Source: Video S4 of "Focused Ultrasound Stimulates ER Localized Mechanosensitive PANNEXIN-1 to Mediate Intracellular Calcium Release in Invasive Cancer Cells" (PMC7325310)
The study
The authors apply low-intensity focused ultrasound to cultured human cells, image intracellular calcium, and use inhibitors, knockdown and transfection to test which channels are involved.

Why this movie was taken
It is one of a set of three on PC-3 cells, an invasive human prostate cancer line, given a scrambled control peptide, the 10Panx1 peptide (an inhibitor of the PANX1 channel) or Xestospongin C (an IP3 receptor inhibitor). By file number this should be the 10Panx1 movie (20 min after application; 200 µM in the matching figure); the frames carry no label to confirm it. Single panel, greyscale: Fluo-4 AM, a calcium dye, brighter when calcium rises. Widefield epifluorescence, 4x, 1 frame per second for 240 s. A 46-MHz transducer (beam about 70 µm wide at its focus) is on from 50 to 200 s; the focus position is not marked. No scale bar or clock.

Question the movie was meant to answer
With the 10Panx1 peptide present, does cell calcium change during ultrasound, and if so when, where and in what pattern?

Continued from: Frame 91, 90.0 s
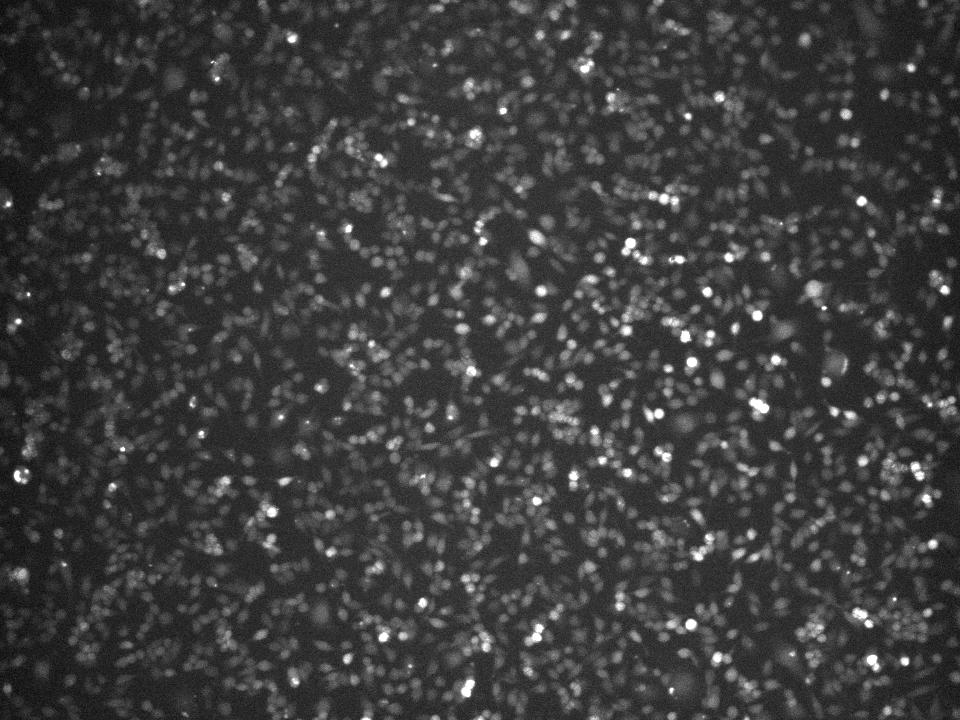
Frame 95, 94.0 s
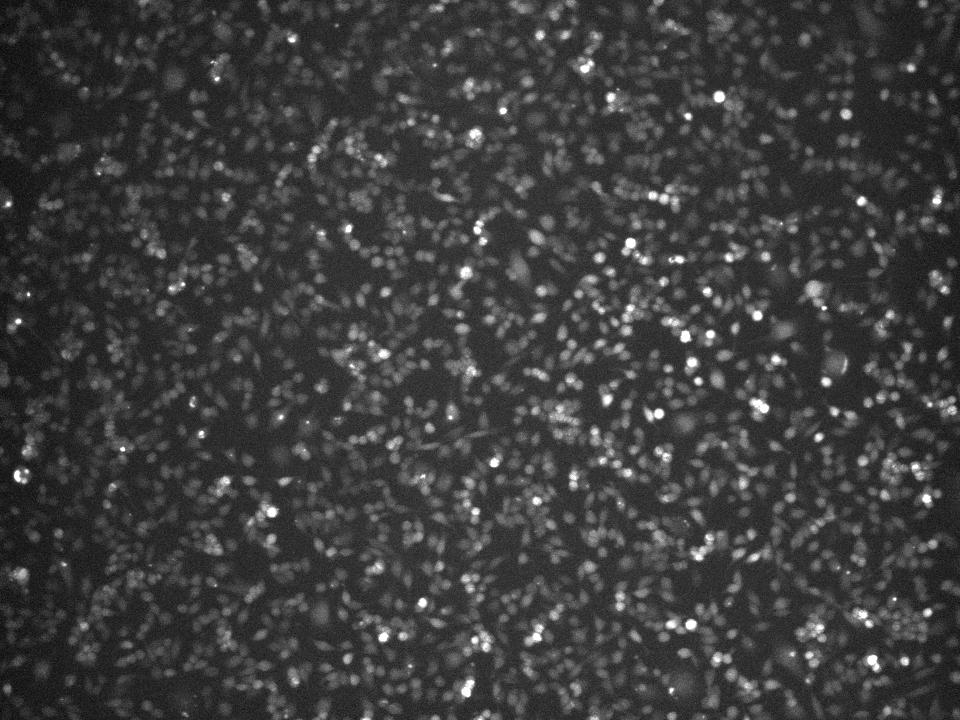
The PC-3 response holds its plateau about 44 s into the ultrasound, with recruitment and recovery nearly equal. About 25 cells double their Fluo-4 signal and a similar number fall back over several seconds, both in the core right of the middle and among isolated responders on all sides. The number of cells above rest is at about its maximum, although the brightest ones are dimming. These gradual declines fit pumps lowering calcium once release or entry slows. A few core cells stay bright, so some transients outlast others.

New recruits remain scattered. One rises by 92 s at the left side of the middle group, close to a short chain of cells that brightens over the same seconds, and others appear above, below and to the right by 93 to 94 s. No front links them, so separate threshold crossings under a shared, uneven stimulus still fit best. In the core, one cell rises by 93 to 94 s just as a bright cell next to it fades, another possible case of local relay, although chance is not excluded.

Late firing shows that some sensitive cells remained unspent. The plateau itself does not reveal how much PANX1 contributes.

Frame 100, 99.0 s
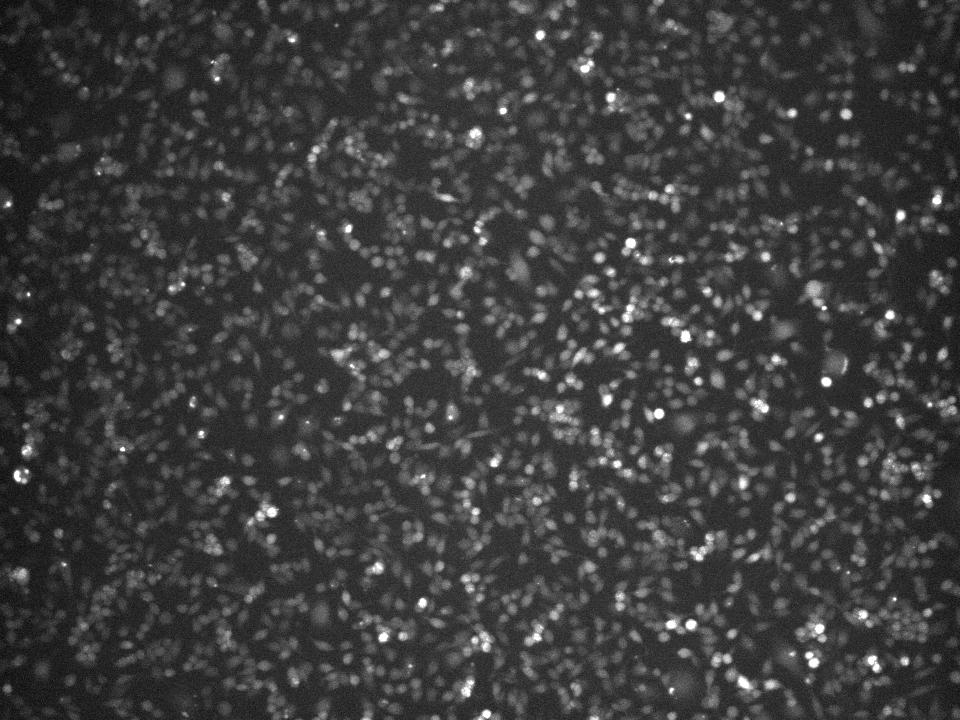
The PC-3 cells sit at the end of their plateau: recruitment continues, and recovery is only beginning to match or slightly exceed it. About 30 cells still double their Fluo-4 signal over these 5 s, with a similar number falling back. In the core right of the middle the most intense cells dim, but many neighbours are moderately bright, and more than two fifths of core cells remain at least a quarter above rest. A row of bright touching cells above the core also fades, as do isolated responders toward the middle and bottom, so pumps are restoring low calcium in the early responders.

The strongest new rises are mostly on the outer right side, near the upper right and along the bottom. On the right, one cell rises by 95 s and another, farther up, over 96 to 97 s as a cell a few cell widths away fades. These two do not touch, so a diffusible messenger or separate delays explain them better than gap junctions.

The active zone is thus shifting from a few intense transients to many weaker ones, while outer cells still fire, without a front. Spent sensitive cells, receptor desensitisation or a thinning messenger all remain possible; none identifies PANX1's contribution.

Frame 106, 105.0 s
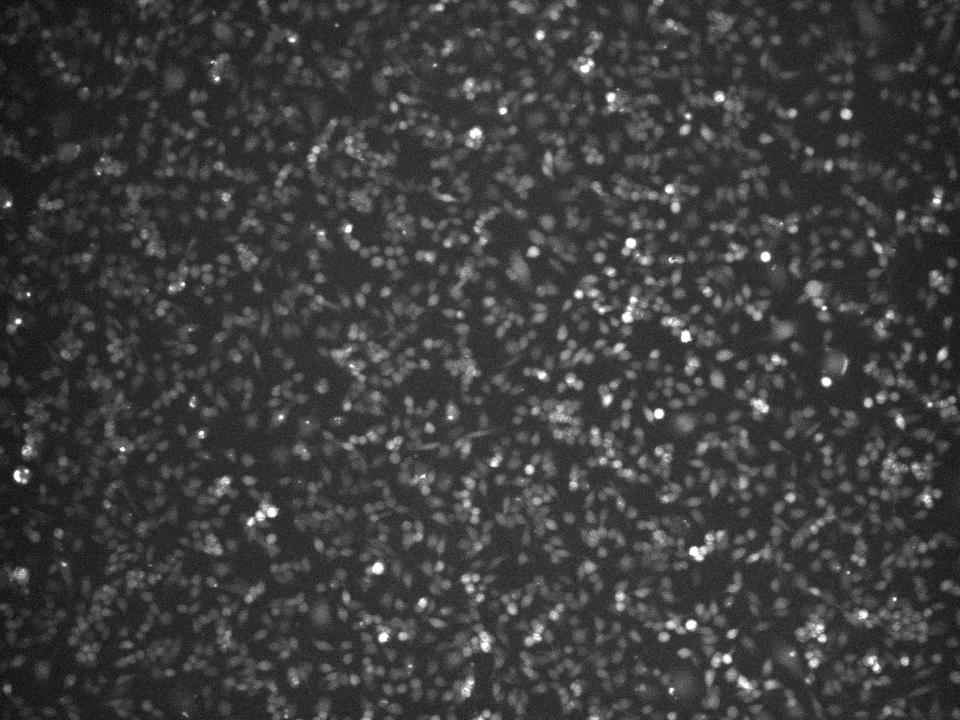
The PC-3 cells begin to settle toward resting calcium about 55 s into the ultrasound, as pumping now outpaces release or entry. Nearly twice as many cells fall back as newly rise, and the core right of the middle loses Fluo-4 signal over several seconds. Isolated cells near the upper right, right edge and bottom fall too, as does a short curved row of cells to the left of the core. The decline across separate cells suggests that the shared drive is weakening or the cells are becoming less responsive to it.

Recruitment slows but does not stop: about 20 cells still double their signal. One just left of the core brightens by about 102 s, another below it by about 103 s, and one in a small cluster toward the lower right over the same seconds. They are far apart and no front links them, so late, separate threshold crossings fit better than contact relay.

A few core cells stay intensely bright throughout, which could mean continued entry, poor clearance or heavy dye load. The decay alone does not reveal whether PANX1 is blocked.

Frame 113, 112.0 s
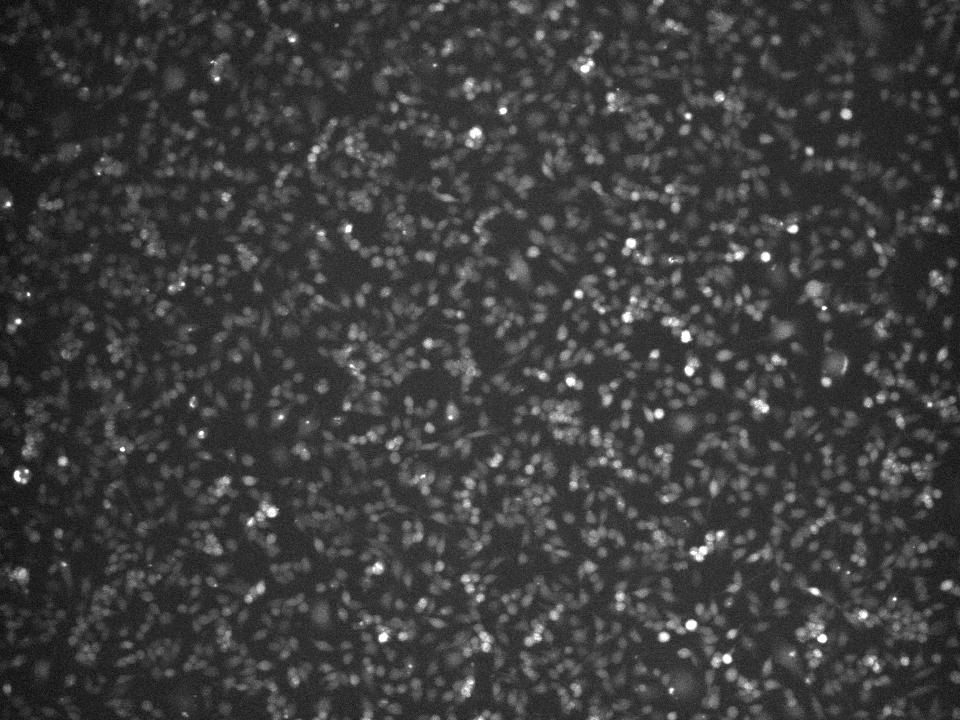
The PC-3 response is in steady decline about 60 s into the ultrasound: more than twice as many cells recover as newly fire. Fluo-4 signal falls gradually over this interval in cells right of the middle, along the top, on the right side and below the middle, as pumps restore low calcium across cells that do not touch. Recovery is far from complete. About 110 cells are still up by at least half, roughly two thirds of the number at the peak, and nearly a third of core cells remain above rest.

Some 17 to 20 cells newly fire. One in the lower right rises by about 108 s, one in the upper right by 110 s and another beside the core by 110 to 111 s. By 112 s a further cell in the lower right is bright near a persistently bright one, and an isolated cell has risen far to the left. No order or front links them, so late threshold crossing or occasional spontaneous firing fits better than a travelling wave.

Three core cells remain intense throughout, outlasting the usual transient of 10 to 20 s, so sustained entry or poor clearance is likely there. With the stimulus presumably unchanged, the fade suggests adaptation or a depleted messenger, but it does not reveal PANX1's share.

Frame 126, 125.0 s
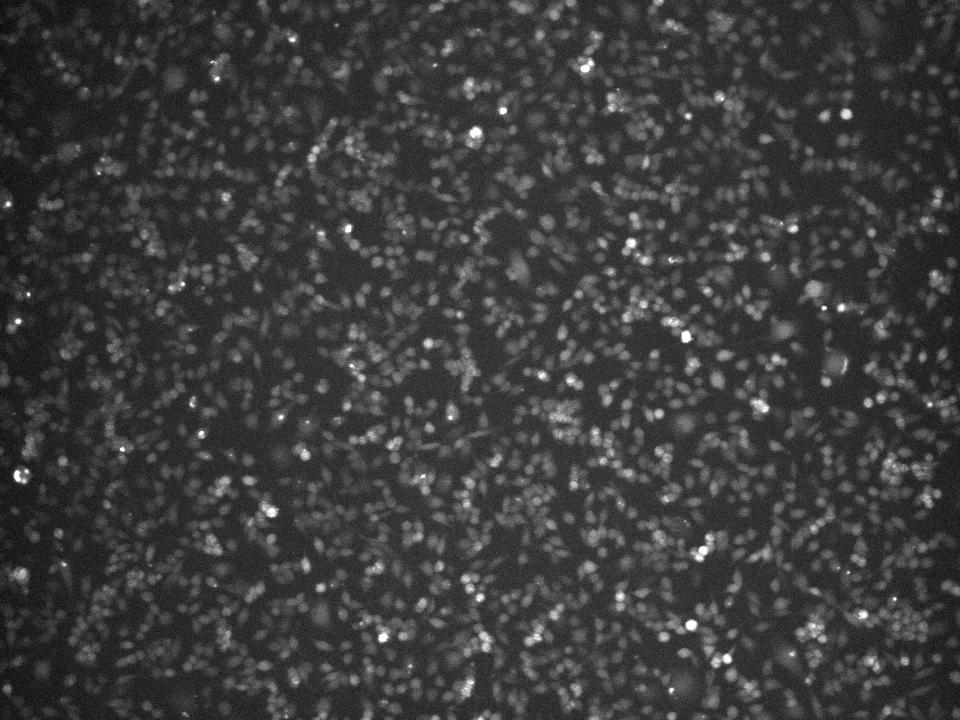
The PC-3 cells continue to clear calcium 75 s into the ultrasound, though the stimulus should still be on. Fluo-4 fades over several seconds in most remaining responders: separated cells in and around the core, a pair toward the lower right and the isolated cell far to the left. Even some long-lasting bright core cells fade, so those were prolonged transients in cells that could still clear calcium. About 70 cells are still up by half, well under half the peak number, and one or two stay intense.

New firing has not stopped. Roughly 15 to 20 cells, more than one per second, still pass through a clear transient start, scattered over the whole layer. In the core, one rises by 116 to 118 s as a close neighbour fades. Others fire in the lower left around 117 to 121 s, including in parts of the layer that were silent during the main burst, and a few near the right side are brighter at 125 s. They are too scattered for a wave.

The drive has therefore fallen rather than vanished. Weakening messenger, receptor adaptation or partial PANX1 block could each contribute to the low rate.

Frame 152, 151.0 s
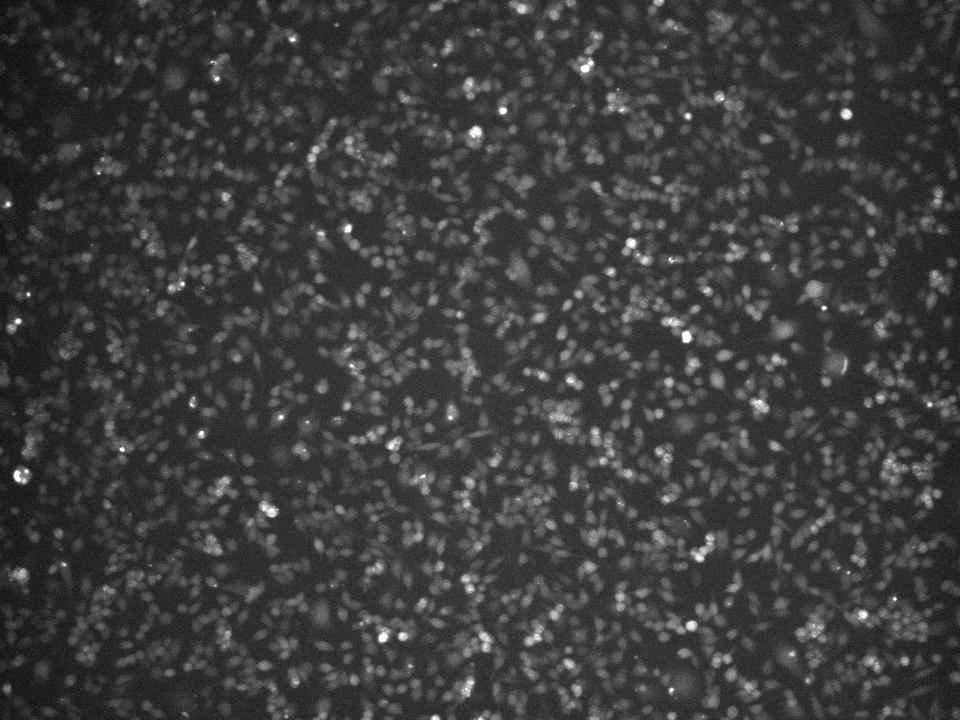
The PC-3 cells have settled into a low, continuing rate of isolated calcium transients about 100 s into the ultrasound. Around 30 clear Fluo-4 transients pass in these 26 s, more than one per second, while the baseline before ultrasound had almost none. Just above the core, one cell is bright at 129 s and has faded by 134 s. In the upper right, the cell beside a steadily bright one peaks near 129 s and is dim by 138 s, and a cell near the bottom is newly bright by 147 to 151 s beside a persistently bright one. About a quarter of the new rises are now in the left part of the layer, where few cells fired during the main burst; there one in the lower left is intense at 135 s. No front links any of them.

At least two cells that fired in the first burst, in the middle and toward the upper right, fire again at 136 to 137 s. Their stores have refilled and their receptors can respond, so ER depletion does not explain the decline in them.

The main burst has faded while the stimulus should still be on, but the cells are not silent. Late firing in outlying cells fits a messenger that has spread and thinned, or weak drive reaching them late; neither reveals PANX1's share.

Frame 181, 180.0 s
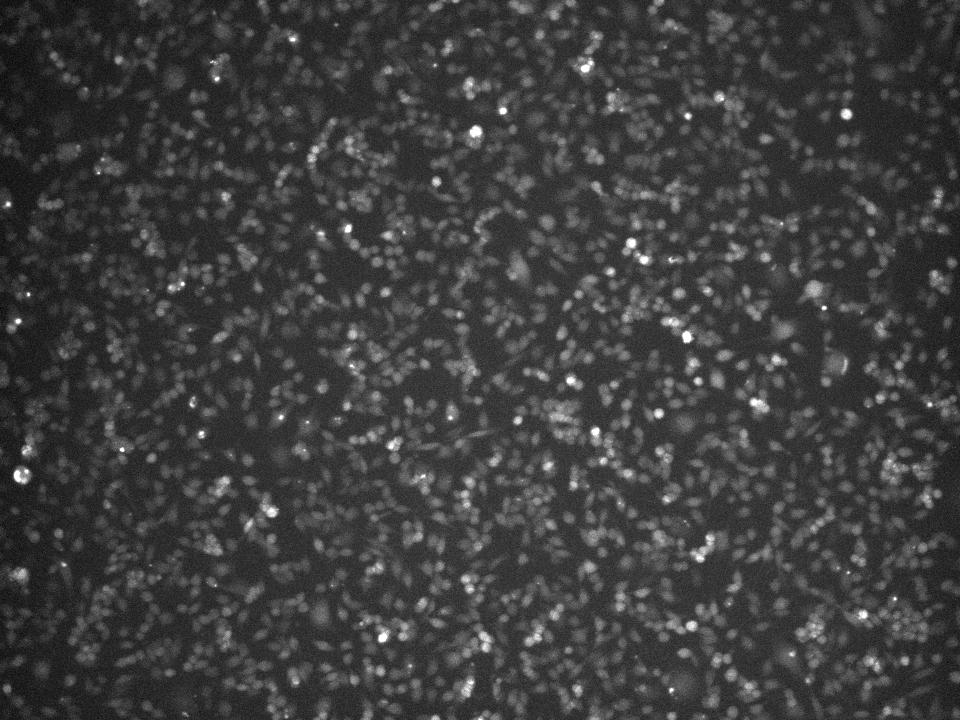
The PC-3 cells keep firing isolated calcium transients at a steady low rate 100 to 130 s into the ultrasound, without resuming the earlier burst. About 40 clear Fluo-4 transients pass in these 29 s, and new rises match recoveries. They are spread across the layer rather than confined to the old core: about a third of the new rises lie in its left part, including single cells at the far left around 157 and 168 s. In and around the core, separated cells peak near 158, 165 and 175 s and recover over 10 to 20 s, an isolated cell above the middle is bright at 175 s, and another on the core's right at 180 s. The cell newly bright near the bottom at 151 s stays high past 166 s and then recovers.

Several are firing for a second time, including a cell in the middle at about 160 s and the one above it at 175 s, both first-burst responders. They can refill and re-release their stores, as in IP3-driven oscillations at low drive.

The rate, far above the baseline before ultrasound, favours continuing weak drive over purely spontaneous firing. Adaptation is therefore incomplete. Most touching neighbours stay at rest, so relay is weak at best, and PANX1's share remains unresolved.

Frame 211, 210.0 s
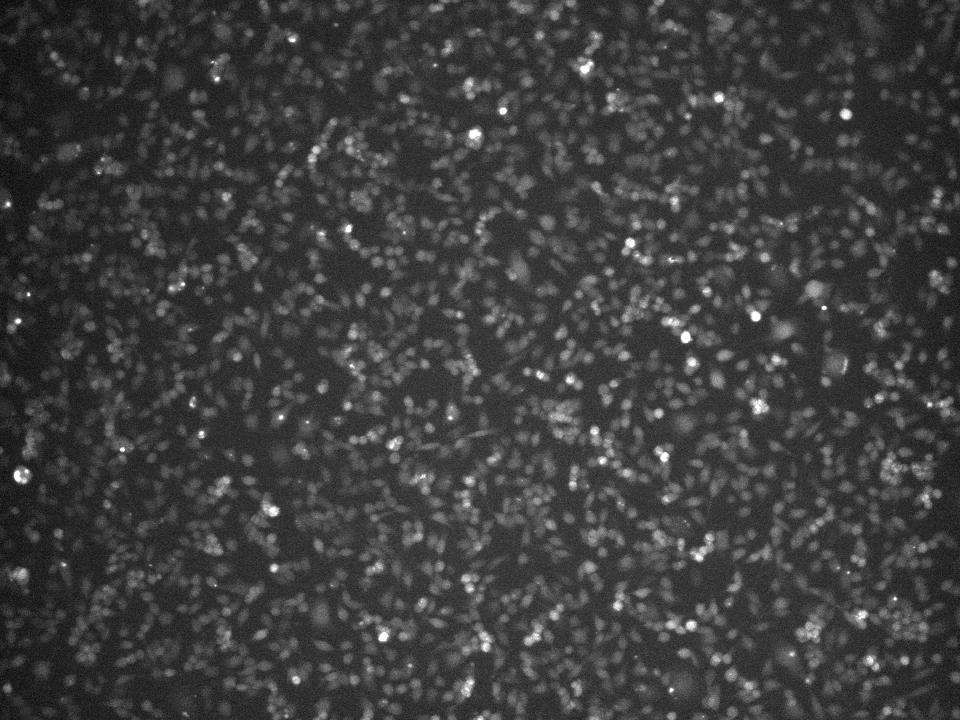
The PC-3 cells carry their low rate of isolated calcium transients through the scheduled end of ultrasound at 200 s and for most of the next 10 s, with no burst at switch-off. Nearly 40 clear Fluo-4 transients pass between 180 and 210 s, a little over one per second both before and just after 200 s. Just left of the core, two separated cells are bright at 195 s and have largely recovered by 210 s, so their pumps still clear calcium.

After 200 s, a cell to the right of the core is intense at 205 and 210 s, a small cell in the lower left is bright over the same period, and another near the bottom is bright at 210 s. Several of these, including the lower-left cell and the one right of the core, also fired during the first burst, so stores and receptors have recovered in them. They are far apart and no front links them.

Firing that outlasts the stimulus by seconds fits a lingering messenger or release already under way when the ultrasound stopped; spontaneous firing is not excluded. The main burst had faded long before switch-off, so its decline reflects adaptation or a thinning messenger, not loss of stimulus. PANX1's share remains unresolved.

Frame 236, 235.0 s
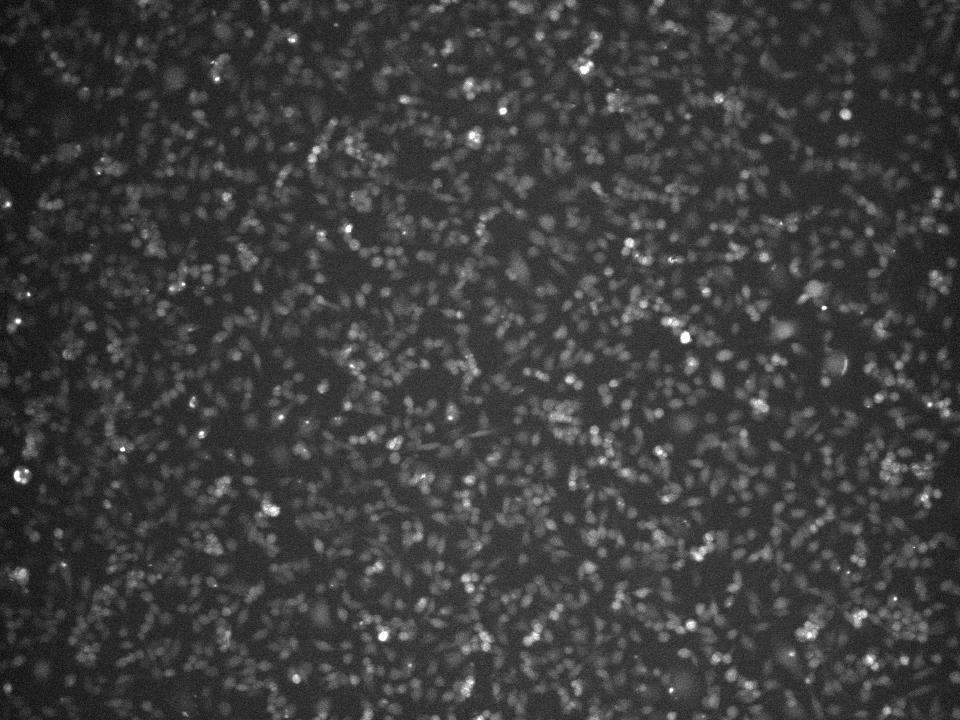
The PC-3 cells return almost entirely to resting calcium in the 35 s after ultrasound should have ended, and their low-rate firing all but stops. From about 10 s after switch-off, only about six clear Fluo-4 transients appear in 25 s, against more than one per second during the preceding minute, and the number of cells still raised by half falls from about 30 to fewer than ten. The intense cell right of the core holds its signal to 214 s, weakens by 218 s and is largely recovered by 222 s, so its pumps regain control. The small cell in the lower left recovers sooner, and other moderately bright cells in and below the core also fade.

The steep fall soon after the stimulus ends makes spontaneous firing a weak explanation for the late transients. It suggests that ultrasound was still supplying drive, probably through a messenger that clears within about 10 s; firing in companion PC-3 movies also dies away over the same seconds. One core cell stays intense, so poor clearance or heavy dye load is likely there.

Overall, with 10Panx1 presumably present, the cells gave a delayed, scattered burst and then weak, stimulus-dependent firing. Set beside the companion scrambled-peptide movie, in which about 70% of cells responded against about 20% here, the response is smaller and later, though not abolished.

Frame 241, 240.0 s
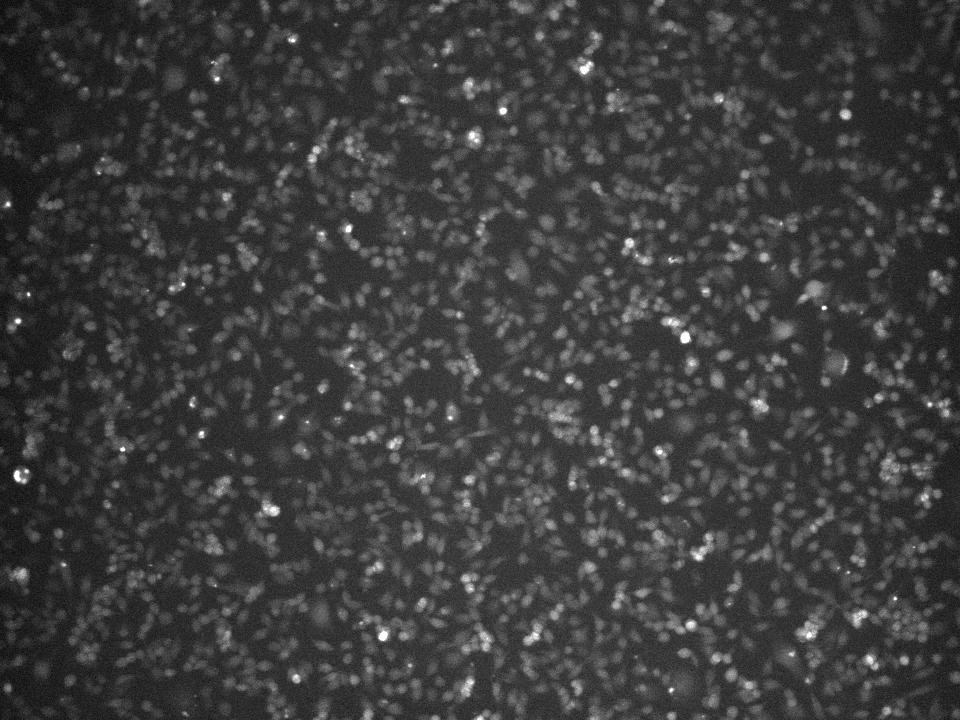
The PC-3 cells stay at resting calcium through these last 5 s, about 40 s after ultrasound should have ended, with pumps again balancing entry and ER leak. No cell shows a clear new Fluo-4 transient, and no neighbours brighten together or in sequence. The one intense cell right of the core holds its level without affecting the cells around it, so it behaves like a cell with poor clearance or heavy dye load rather than a source of signal.

So short a quiet stretch adds little to the case that residual drive has run down, since late transients were already rare. The cells across the former active zone still hold dye and sit at a level like their neighbours', which argues against widespread membrane rupture as the cause of the earlier rises. The movie ends with calcium control restored; how much PANX1 contributed still depends on comparison with the scrambled-peptide cells.

